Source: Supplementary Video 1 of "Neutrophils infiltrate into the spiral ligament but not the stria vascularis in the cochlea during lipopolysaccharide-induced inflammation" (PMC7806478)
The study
The authors surgically expose the cochlea of living, anaesthetised mice, leaving its bone intact, and image the lateral wall (stria vascularis and spiral ligament) through the bone. They ask how neutrophils behave there with and without inflammation caused by injecting lipopolysaccharide (LPS) into the middle ear.

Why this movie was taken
It is the untreated control, labelled "Untreated", with no LPS given. The mouse is LysM-GFP+/-. Green is LysM-GFP, reported to mark mainly neutrophils, with dimmer signal in some monocytes or macrophages. Red is Texas Red-dextran (70 kDa) injected into the blood to show vessels. Blue is second-harmonic signal from the cortical bone. Single panel, 20x objective. The methods give z stacks of 50-58 planes, 1 µm apart, every 60 s for cell migration; whether every frame here follows that interval is unsure. The printed clock runs from 0 to about 53 min 29 s. Scale bar 50 µm. The two regions of the lateral wall are not labelled in the frames.

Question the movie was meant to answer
In the untreated cochlear lateral wall, where are the GFP-positive cells relative to the vessels, what shape are they, and do they move?

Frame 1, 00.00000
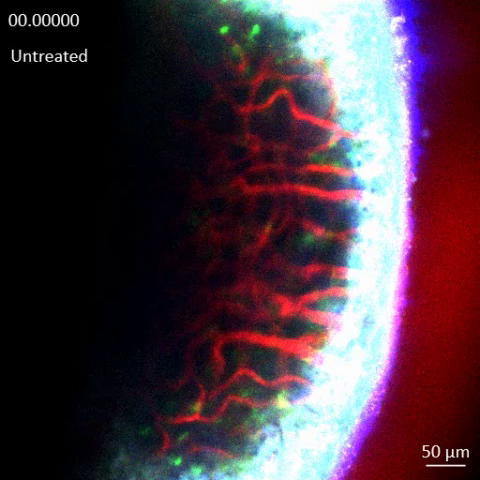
The cochlear lateral wall runs on blood supply: the stria vascularis pumps potassium into endolymph and sustains the endocochlear potential that hair cells depend on, while the spiral ligament supports it and recycles potassium. Work elsewhere shows that strial capillaries form a tight blood-labyrinth barrier, with pericytes and resident macrophages alongside. This untreated ear tests what LysM-GFP cells do there without an LPS challenge: whether they sit in or beside vessels, and whether they patrol or stay put.

At the start, the vascular bed is filled. Dextran outlines roughly parallel vessels running inward from the bone, some branching or looping, with a fainter, finer mesh between and beyond them. The mesh may be strial capillaries and the larger vessels ligament, but nothing here labels that boundary. Dextran stays largely within distinct vessel profiles, so there is no obvious gross leak.

LysM-GFP cells are sparse. A few bright, compact bodies about 10 µm across, a size that fits neutrophils, lie toward the two ends of the exposed wall; dimmer, irregular signal beside vessels could be macrophages or monocytes. Some overlap dextran, but a projection could not separate intravascular from perivascular cells. Signal merging with bone cannot be counted as cells, and one frame cannot show movement.

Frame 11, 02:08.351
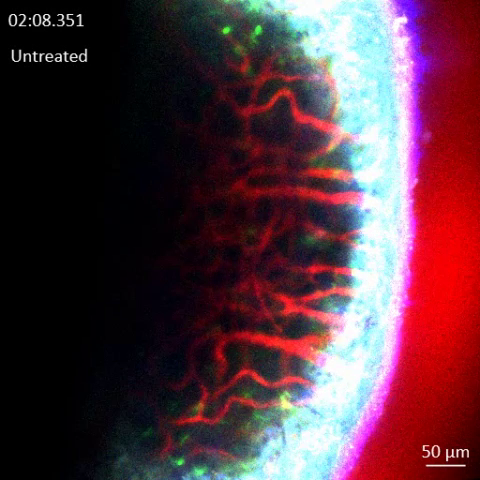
The LysM-GFP cells show no clear migration over these two minutes. The compact, bright cells at both ends of the wall keep their shapes and their places beside neighbouring vessels, and their shifts of about 3 µm match those of the vessels, so the tissue probably moved slightly as a whole. In the companion movie of an ear two days after LPS, a tracked cell covers roughly 90 µm in 21 minutes, about 4 µm per minute, so two minutes cannot exclude slow or intermittent crawling.

The signal on vessels does change. GFP overlapping an oblique capillary mid-wall lies about 17 µm farther along it, toward the parallel vessels, at 1:04, and is gone by 2:08. An overlap about 25 µm long appears near the bone end of one parallel vessel at 1:04 and is still there, within about 5 µm, at 2:08. Leukocytes creeping or pausing in the lumen could do this. One stack per minute cannot show that it is the same cell, and a fine capillary that becomes clearer nearby means a small focus shift may contribute.

Dextran rises steadily outside the bone while the wall's vessels stay sharply outlined. It probably leaks from surgically disturbed vessels into fluid over the cochlea; it gives no evidence of a lateral-wall barrier leak.

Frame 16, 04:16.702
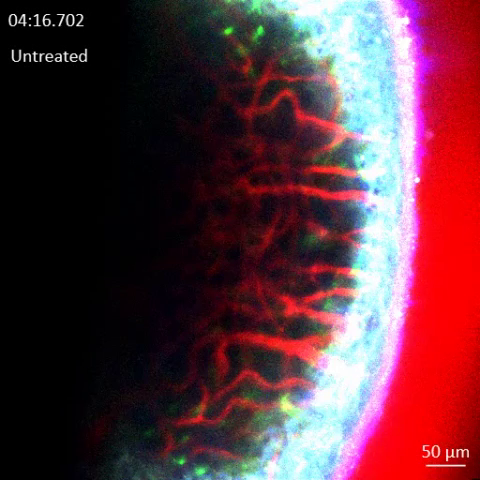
The LysM-GFP cells at both ends of the wall still hold position after four minutes. The paired compact bodies at one end and those at the other stay rounded and keep their spacing, moving only about 3 µm along with nearby tissue. This strengthens the reading of stationary cells, though it does not tell whether they adhere inside vessels or sit beside them.

The GFP overlap on vessels is transient. It returns to the oblique mid-wall capillary at about 3 min and is gone by 4 min. On the larger parallel vessel the overlap near the bone weakens at 3:12, when a second one shows at the vessel's inner end, some 40 µm away; both are gone by 4:16 while dextran there stays bright. Leukocytes passing through or pausing briefly could explain this, but at about one stack per minute no cell can be followed from one place to the other. The bone margin also shifts and a fine capillary fades, so a changing optical plane may explain part of it, including a small GFP patch that strengthens beside a branching vessel.

Dextran keeps accumulating outside the bone; the wall's vessels remain perfused-looking and well outlined.

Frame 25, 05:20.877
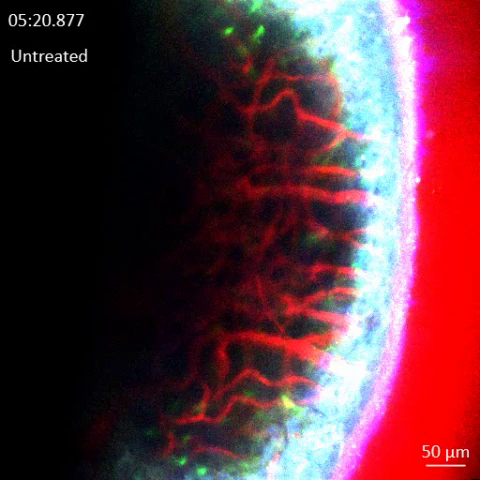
The LysM-GFP cells still do not migrate. The paired compact cells at each end of the wall keep their neighbours and spacing, with shifts of only a few micrometres. One cell in each pair looks slightly more elongated or angular; that could be a small shape change in a living, anchored leukocyte, but one stack cannot separate this from a different optical slice. The brighter GFP body where a vessel meets the bone also stays put, as a resident macrophage or an arrested neutrophil would.

The GFP patch beside the branching vessel has now weakened. The vessel's fork dims at the same time, while a thin capillary just inward of it comes into view, so a changed plane probably accounts for the patch better than a cell arriving and leaving.

Dextran still fills distinct vessels, with no sign of a new leak into the wall. The dimming fork is therefore weak evidence for any change in flow.

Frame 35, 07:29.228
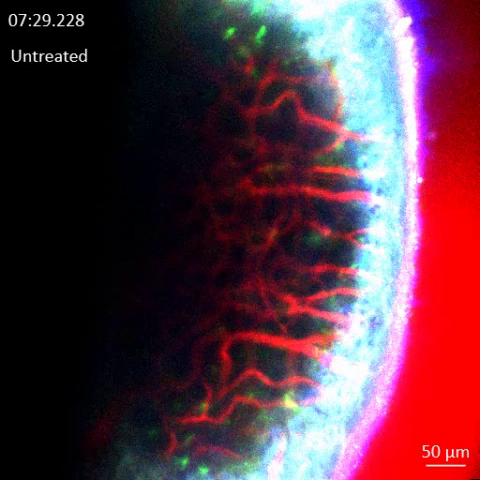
The resident-looking LysM-GFP cells remain anchored through seven minutes: the compact pairs at both ends of the wall and the body where a vessel meets the bone keep their places, with only minor changes in outline.

The possible moving population is inside the vessels. By 7:29, LysM-GFP overlaps the inner stretch of one larger parallel vessel just as dextran dims there, although that stretch was filled with dextran a minute earlier. A leukocyte in the lumen would displace labelled plasma and look like this. GFP also reappears on the oblique mid-wall capillary. Both signals are new in a single stack, so transit, brief arrest and a focus change remain possible.

Dextran outside the bone falls sharply by 6:25, most at one end, then partly recovers, while the wall's vessels stay bright. The fluid over the cochlea was probably exchanged or displaced, then refilled by surgical leakage. The earlier account of steady accumulation therefore no longer holds, but this pool is still separate from the wall's circulation.

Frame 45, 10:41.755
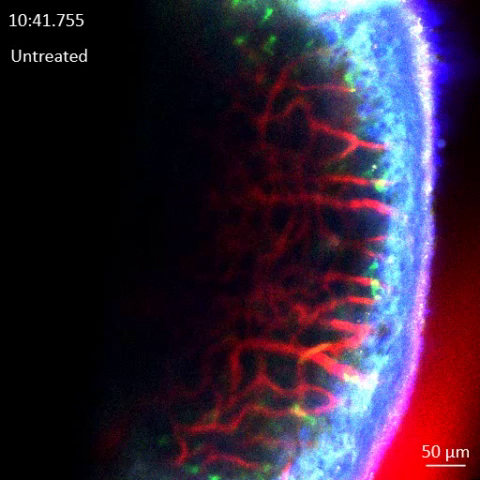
The LysM-GFP population is larger than the first note suggested, but there is no sign that it grew. By 8:33 the field has moved about 16 µm, every signal has fallen to roughly half, and the bone is much less saturated; GFP bodies now show along the bone margin where vessels leave the wall. They appear together with this optical change and then stay for two minutes, so they were probably hidden rather than recruited. Several are elongated or irregular and touch vessel ends, as perivascular macrophages or adherent neutrophils could. The body beside the looping vessel now shows a thin arm about 25-35 µm long that the bone signal had masked. It and the compact cells at both ends shift with the tissue.

Intravascular traffic remains the best candidate for movement. GFP leaves the inner parallel vessel and oblique capillary. At 9:37 a short overlap, about 15 µm long, lies on the lower limb of a large vessel's fork, and by 10:41 a streak about 45 µm long fills much of the fork's other limb. That is too long for one rounded neutrophil; a cell passing during the scan, or several cells, could produce it.

Dextran outside the bone nearly vanishes, then starts to return, supporting fluid exchange and surgical leakage.

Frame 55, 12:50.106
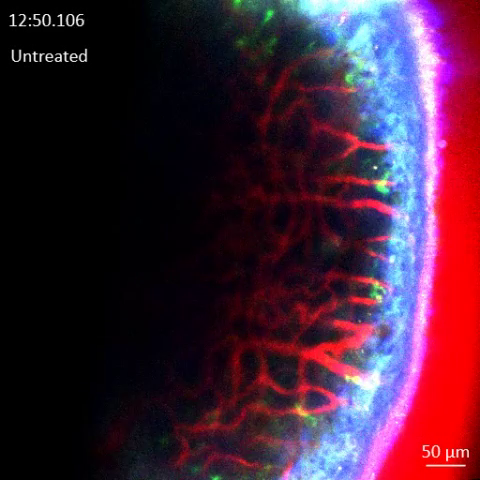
The LysM-GFP bodies at the bone margin keep their positions on the vessel ends but change outline. The rounded one on a parallel vessel becomes notched and branched by 12:50, and the cluster between two vessels opens by 11:45 into a lobed shape around dark gaps, while a compact spot next to it fades. Living macrophages moving short processes around a vessel could do this, and so could adherent neutrophils. But bodies near the upper end also turn ragged by 12:50 as the fine capillaries change, so a deeper or shallower optical slice probably contributes. No body travels along the wall.

The long GFP streak at the large fork is gone by 11:45 and dextran fills that branch, so it left no lasting plug. A fainter overlap, about 13 µm long, lies on the fork's lower limb at 11:45, close to where one lay at 9:37, and is gone by 12:50. This fits further leukocytes passing in flow. A weak overlap also returns to the oblique mid-wall capillary at 11:45 and is gone a minute later.

Dextran refills the fluid outside the bone from one end, consistent with renewed surgical leakage, while the wall's vessels stay sharply bounded.

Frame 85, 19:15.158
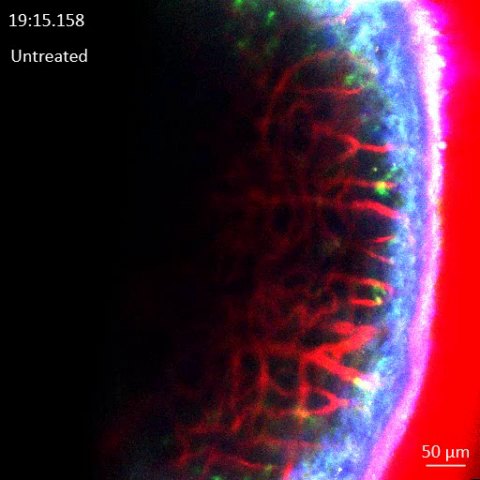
The LysM-GFP cells at the bone margin remain anchored for another six minutes while their outlines keep changing. The body on the parallel vessel goes from notched to more compact, with a tail on one side, and from about 15 min a thin GFP arm reaches from it toward the bone. Its centre stays on the same stretch of vessel, so this looks like a cell, or a small group, reshaping in place, as a perivascular macrophage would; adherent neutrophils are also possible. More GFP is visible around it by 19:15, but the bone edge has drawn back and the fine capillaries look different, so a changed slice probably reveals some of it.

The lobed cluster now sits inside a hairpin of dextran-filled vessel, which supports a perivascular site.

Dim GFP bodies, 10-20 µm long, each appear in the mid-wall for one stack, at 14:58 and, about 45 µm away, at 16:02. At 17:06 GFP briefly overlaps the branching vessel's fork and the larger fork, then clears. All of these again fit leukocytes passing in blood, though the two dim bodies could also have crossed the slice.

Dextran fills the fluid outside the bone by about 14 min and stays high, without obvious leakage in the wall.

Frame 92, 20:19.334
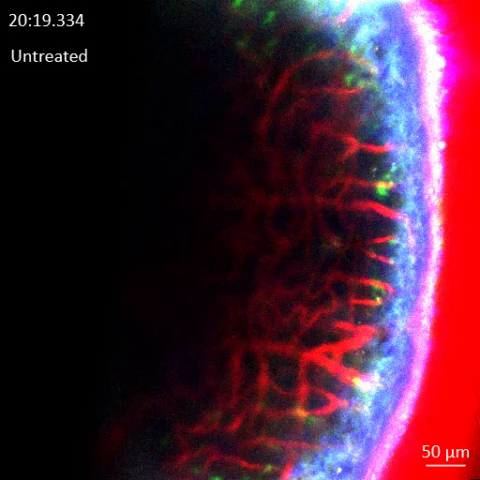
The LysM-GFP cells stay anchored over this minute, which adds one new stack. The body on the parallel vessel keeps its centre and its contact with the vessel but looks more broken up, and its neighbours toward the bone are more visible. The cluster inside the hairpin stays there, slightly dimmer. Small process movements by perivascular macrophages could explain this, but the vessels argue for a changed slice: the branching vessel's fork shortens while a fine capillary linking the hairpin's inner side comes into view.

Small GFP spots now show at the bone-side ends of the two short mid-wall vessels. With the plane changing, these are more likely cells coming into view than arrivals.

The body at the capillary junction below the large fork is the one that sat where a vessel meets the bone at 0:00. After 20 minutes it has the same site and a faint arm, unlike the brief overlaps on vessels, so it is an adherent or perivascular cell rather than one passing in flow. Dextran remains confined to the wall's vessels, with no visible sign of a stalled segment or leak.

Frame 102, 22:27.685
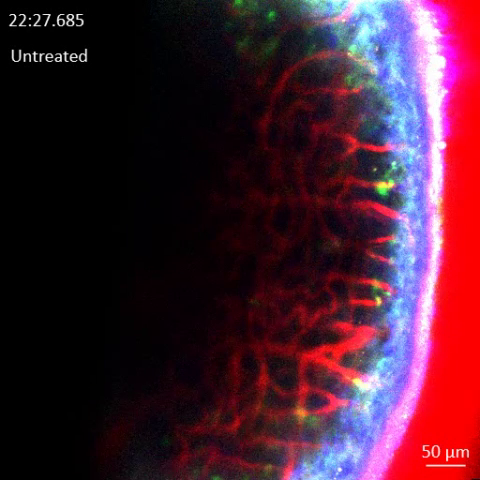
The perivascular LysM-GFP cells stay anchored through two more stacks, with no sign of migration along the wall. The body on the parallel vessel looks compact again, its brightest part still lying against the vessel and overlapping dextran. Its broken-up look a minute ago was therefore probably reversible reshaping or a different slice, not the cell coming apart. The small GFP spots between it and the bone stand out more but hold their places, so they may be processes or neighbouring cells. The cluster inside the hairpin also stays put.

The body at the capillary junction below the large fork, in place since the start, keeps its site and faint arm, as an adherent or perivascular cell would; the dextran around it shows no obvious blockage.

A faint GFP speck appears on a fine capillary farther from the bone by 22:27. It could be a passing leukocyte, but other fine vessels also change in clarity, so one stack cannot decide. The wall's vessels remain sharply bounded.

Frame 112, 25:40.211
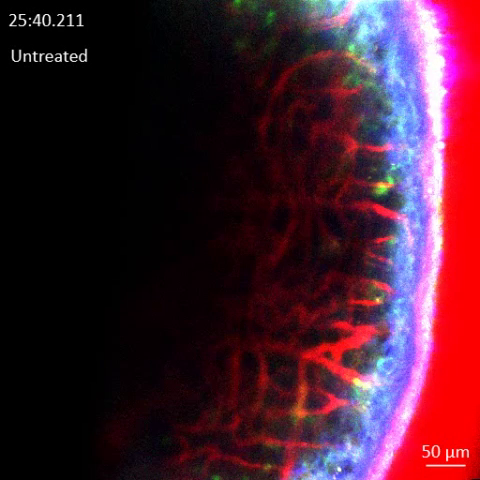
Most LysM-GFP cells stay anchored while the intravascular signal keeps changing. The body at the capillary junction below the large fork, at the same site since 0:00, is an adherent or perivascular cell by its persistence. At 24:36, GFP overlaps the large fork around its small gap; by 25:40 that overlap is gone, and a streak about 30 µm long lies along the capillary joining the fork to the junction and runs into the junction cell. Leukocytes entering this branch could produce that sequence, but no cell can be tracked between stacks. The streak is long for one rounded neutrophil, so a cell stretched in the narrow lumen, one smeared by flow during the scan, or several cells are more likely. Dextran still fills the branch, so there is no sign of a plug.

The body on the parallel vessel and the hairpin cluster keep their sites but dim by 25:40. A mid-wall oblique vessel appears at the same time, so a changed slice probably contributes. The faint speck farther from the bone is still just visible at the same place at 23:31 and lost by 24:36, so it remains undecided.

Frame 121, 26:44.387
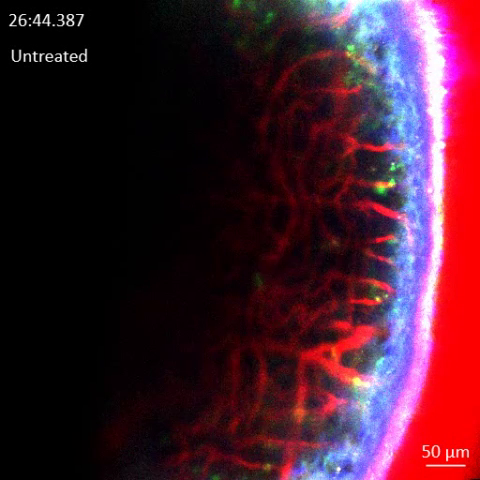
The intravascular LysM-GFP signal turns over again while the perivascular cells stay put. The streak on the capillary between the large fork and the junction is gone one stack later, leaving dextran along that branch. Seen in one stack only, it fits leukocytes passing through, or pausing for under about two minutes, without leaving a plug. GFP overlaps the fork again around its small gap, as it did at 24:36, so this may be another passage. The junction cell persists but is weaker, still consistent with an adherent or perivascular cell.

A dim GFP body, roughly 10 by 20 µm, appears deep in the wall, well away from the bone, among fine capillaries. It could be a leukocyte arriving in blood, but mid-wall capillaries also change in clarity, so it may have come into the slice.

The body on the parallel vessel and the spots toward the bone regain brightness and sharpness at the same sites, as do nearby vessels. Their earlier dimming was therefore probably optical.

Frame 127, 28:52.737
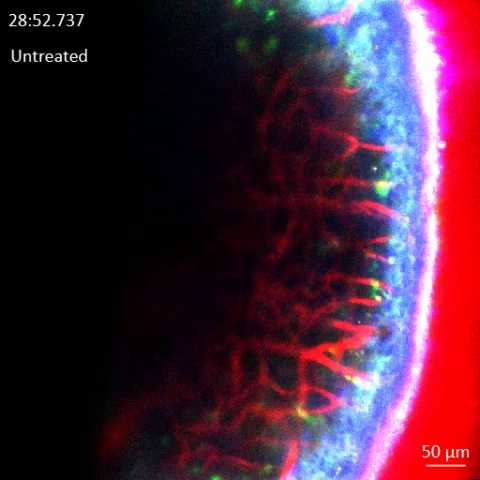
The LysM-GFP cells remain anchored, and most of this interval's changes are optical. At 27:48 dextran outside the bone drops unevenly, the GFP and bone signals roughly double, the bone signal reaches farther into the wall, and capillary loops near the junction below the large fork become distinct. Fluid over the cochlea was probably exchanged, which changed both the light reaching the wall and the plane in focus. In the same stack, the body on the parallel vessel becomes rounded and most of the spots beside it disappear, leaving one small speck; its site does not change. This weakens the earlier case for active reshaping, since depth alone can alter its outline this much.

The junction cell sharpens at its site of 0:00, with its arm extending beside the vessels, favouring an adherent or perivascular cell. The dim body deep in the wall is lost by 27:48, so it was either passing or left the slice.

GFP at the large fork stays within about 10 µm through three stacks, 26:44 to 28:52, longer than the overlaps before it; a leukocyte pausing there for at least two minutes would fit. At 27:48 a GFP patch about 13 µm across also shows beside the parallel vessel and is gone a minute later. Dextran outside the bone refills by 28:52, while the wall's vessels stay filled and bounded.

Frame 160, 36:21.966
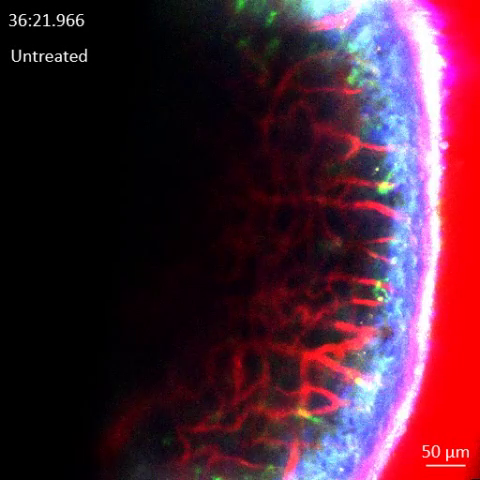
Small numbers of LysM-GFP leukocytes probably pass through, and sometimes pause in, the wall's capillaries, while the perivascular population stays anchored. GFP at the large fork is gone by 29:56. At 31:01 a bright, compact GFP body about 10 by 16 µm appears on the capillary between the large fork and the junction. It holds its site to within 2 µm at 32:05 and is gone by 33:09, with dextran still along the branch. A neutrophil arrested for one to three minutes fits this better than the earlier streak did.

Two more compact bodies appear deeper at 31:01. The one near the oblique vessel is followed at 32:05 by a fainter body about 12 µm nearer that vessel's end, and then by none; a cell creeping along the capillary would fit, as would two cells. The one in the fine mesh is absent at 32:05, a dimmer body lies about 13 µm away at 33:09, and a more elongated one is back at the first site at 34:13; nothing is left there by 35:17. It may be one cell pausing, successive cells lodging at the same place, or one leaving and re-entering the slice; nearby capillaries also vary in clarity.

The junction cell holds its site and shows its thin arm clearly, about 25 µm long, favouring an adherent or perivascular cell. The hairpin cluster looks lobed again at its old site.

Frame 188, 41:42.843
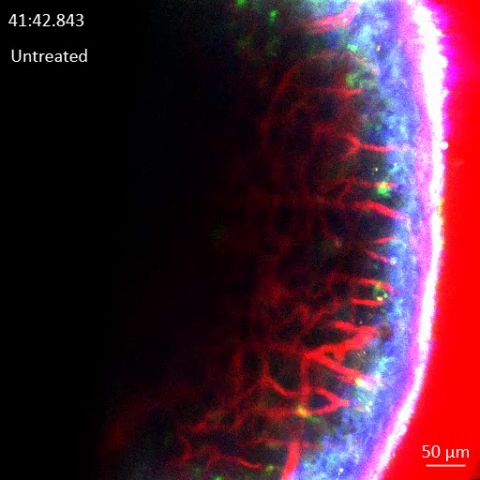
The LysM-GFP cells behave as before: anchored cells keep their sites beside vessels, while a few vessel-associated signals come and go. At 37:26 a compact body about 12 by 16 µm overlaps the parallel vessel just inward of the anchored body, and it is gone one stack later with dextran still there. A small elongated signal, about 15 µm long, does the same near the hairpin's inner side at 39:34. Leukocytes pausing briefly in the lumen fit, as does a change of slice.

The junction cell keeps its place. Its thin arm is weaker relative to the body from 37:26 than it was at 36:21 and is most blurred at 40:38, but it is again a thin line at 41:42. GFP across the wall dims over the same minutes, so nothing suggests that the arm retracted. The hairpin cluster and the body on the parallel vessel vary in outline at fixed sites.

A capillary linking the fine mesh to the branch above the junction appears first as separate segments and is nearly continuous by 41:42. No GFP fills the gap, so there is no evidence that a leukocyte blocked it; a shifting slice is likelier than reopened flow.

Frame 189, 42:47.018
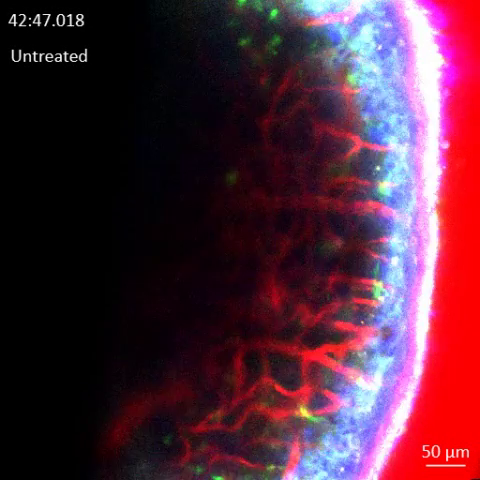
The LysM-GFP cells remain anchored, and this interval mainly brings a brighter, slightly different view. GFP and bone signals rise about one and a half times in one stack and dextran rises less, so more of the bone edge and of the deep vessels crosses into visibility; a looping capillary at the upper end weakens, so the slice has probably shifted a little too. The body on the parallel vessel looks smaller and more compact, and the GFP bodies at the upper end stand out as several distinct, rounded cells. Their sites do not change, so neither reshaping nor recruitment is needed to explain this.

The junction cell keeps its thin arm, brighter along with the rest of the tissue, and a lasting adherent or perivascular cell still fits.

A dim GFP body about 15 µm across appears deep in the wall, away from the bone. It could be a leukocyte pausing in a fine capillary, but with the view changing, one stack cannot show arrival. Dextran still fills bounded vessels.

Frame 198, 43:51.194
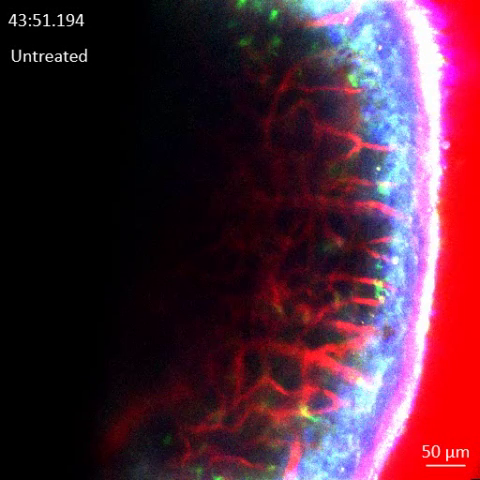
The anchored LysM-GFP cells hold their sites, while vessel-associated signal deeper in the wall changes again in this one new stack. The dim body away from the bone is gone, so its stay in view was brief: a leukocyte moving on through a fine capillary would fit, as would loss from the slice.

Weak GFP now overlaps dextran at three places, each about 10 by 16 µm, in the fine capillaries inward of the hairpin. Several leukocytes passing or pausing there could produce this. One of them lies on the same spot in the fine mesh, to within about 2 µm, as the bodies at 31:01 and 34:13, so this stretch of capillary may favour pausing. However, a capillary at the upper end sharpens and a loop near the large fork thins in the same stack, so a slice change could reveal signal that was already present.

The hairpin cluster looks more lobed and spans the gap between the two limbs, again favouring a perivascular position. The junction cell keeps its site and thin arm after nearly 44 minutes, far too long for passage in flow. Dextran remains within bounded vessels.

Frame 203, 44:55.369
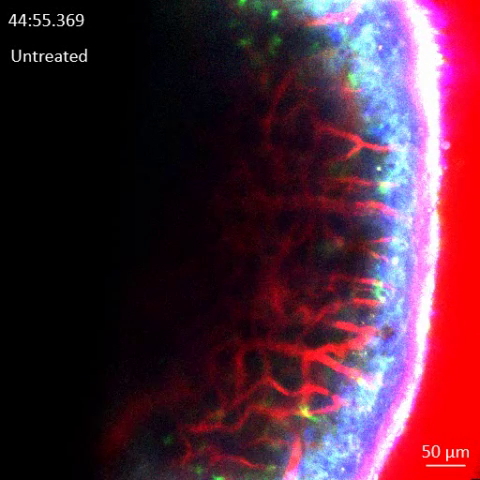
The brief LysM-GFP signal in the fine capillaries inward of the hairpin is gone one stack later, while the anchored cells stay put. Leukocytes moving on with the blood within about a minute would explain this. However, the fine mesh there also blurs, and the straight capillary at the upper end that sharpened last time shrinks to a short stub, so the slice has probably shifted and could have removed the signal by itself.

The hairpin supports a shift too: a thin dextran-filled vessel now shows between its limbs, and the cluster at its bone end looks dimmer and less lobed at the same site. This vessel was probably hidden before rather than newly perfused.

The junction cell still holds the place it had at the start, its arm somewhat fainter, and the rounded cells at the upper end keep their spacing. Dextran remains within bounded vessels around the large fork, with no sign of a plug or leak.

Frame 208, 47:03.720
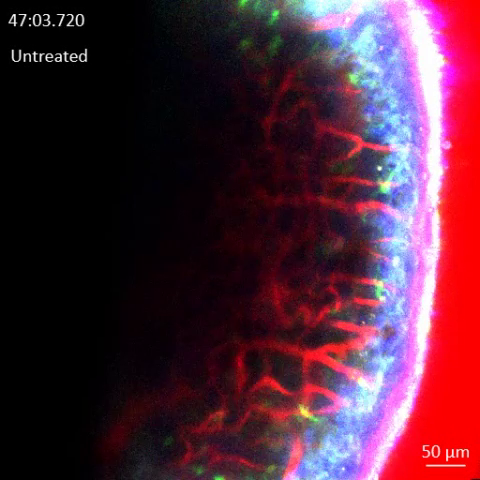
The anchored LysM-GFP cells keep their sites beside vessels, and the only candidates for movement are again brief signals in the capillaries. At 45:59 a dim GFP body about 10 µm across appears deep in the mid-wall, near a faint capillary, and weak GFP overlaps a branch point on the long parallel vessel. The deep body is gone by 47:03 and the overlap has faded, while a new signal about 12 µm across lies on a fine capillary inward of the hairpin. Leukocytes pausing in blood for under about two minutes would fit, but the long vessel also narrows from a blurred band to a tube during these stacks, so a new slice could have hidden or revealed them.

One of the cells at the upper end lengthens, from about 14 µm at 42:47 to 19 µm at 45:59 and 25 µm at 47:03, while its neighbours keep their size and all keep their spacing. It could be stretching or sending out a process in place; a second GFP body or a blurred stack drawn into its outline is as likely.

The junction cell stays at its original site, still with its short arm. The thin vessel between the hairpin's limbs is lost again while the cluster stays, supporting the earlier slice explanation. Dextran remains within bounded vessels.

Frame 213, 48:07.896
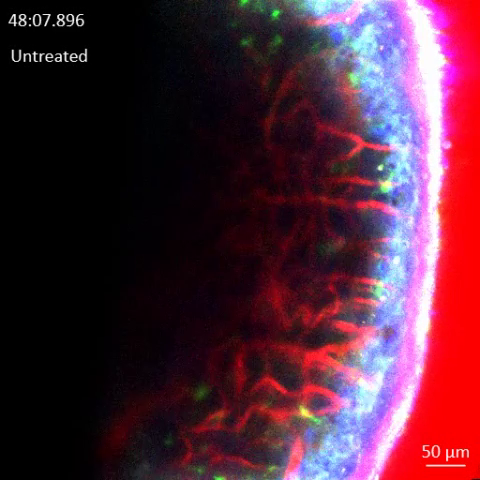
The anchored LysM-GFP cells still hold their sites, and the upper-end cell that had lengthened over the previous two stacks is back to about 14 µm. Its neighbours have not moved, so it either drew in a short extension or was caught in a different slice; it did not set off. The junction cell keeps its arm beside the vessel, at the same place after 48 minutes.

A dim, diffuse GFP body about 15-20 µm across appears deep in the wall, just outside the capillary mesh and inward of the junction. It could be a leukocyte pausing in a vessel too faint to see, or a cell brought into view. One stack cannot show arrival, and the slice has clearly changed: the large fork blurs, an arching capillary at the upper end becomes continuous, and the thin vessel between the hairpin's limbs returns as the cluster dims. That vessel's repeated return at the same site favours changing depth over intermittent perfusion. Dextran shows no new leak into the wall.

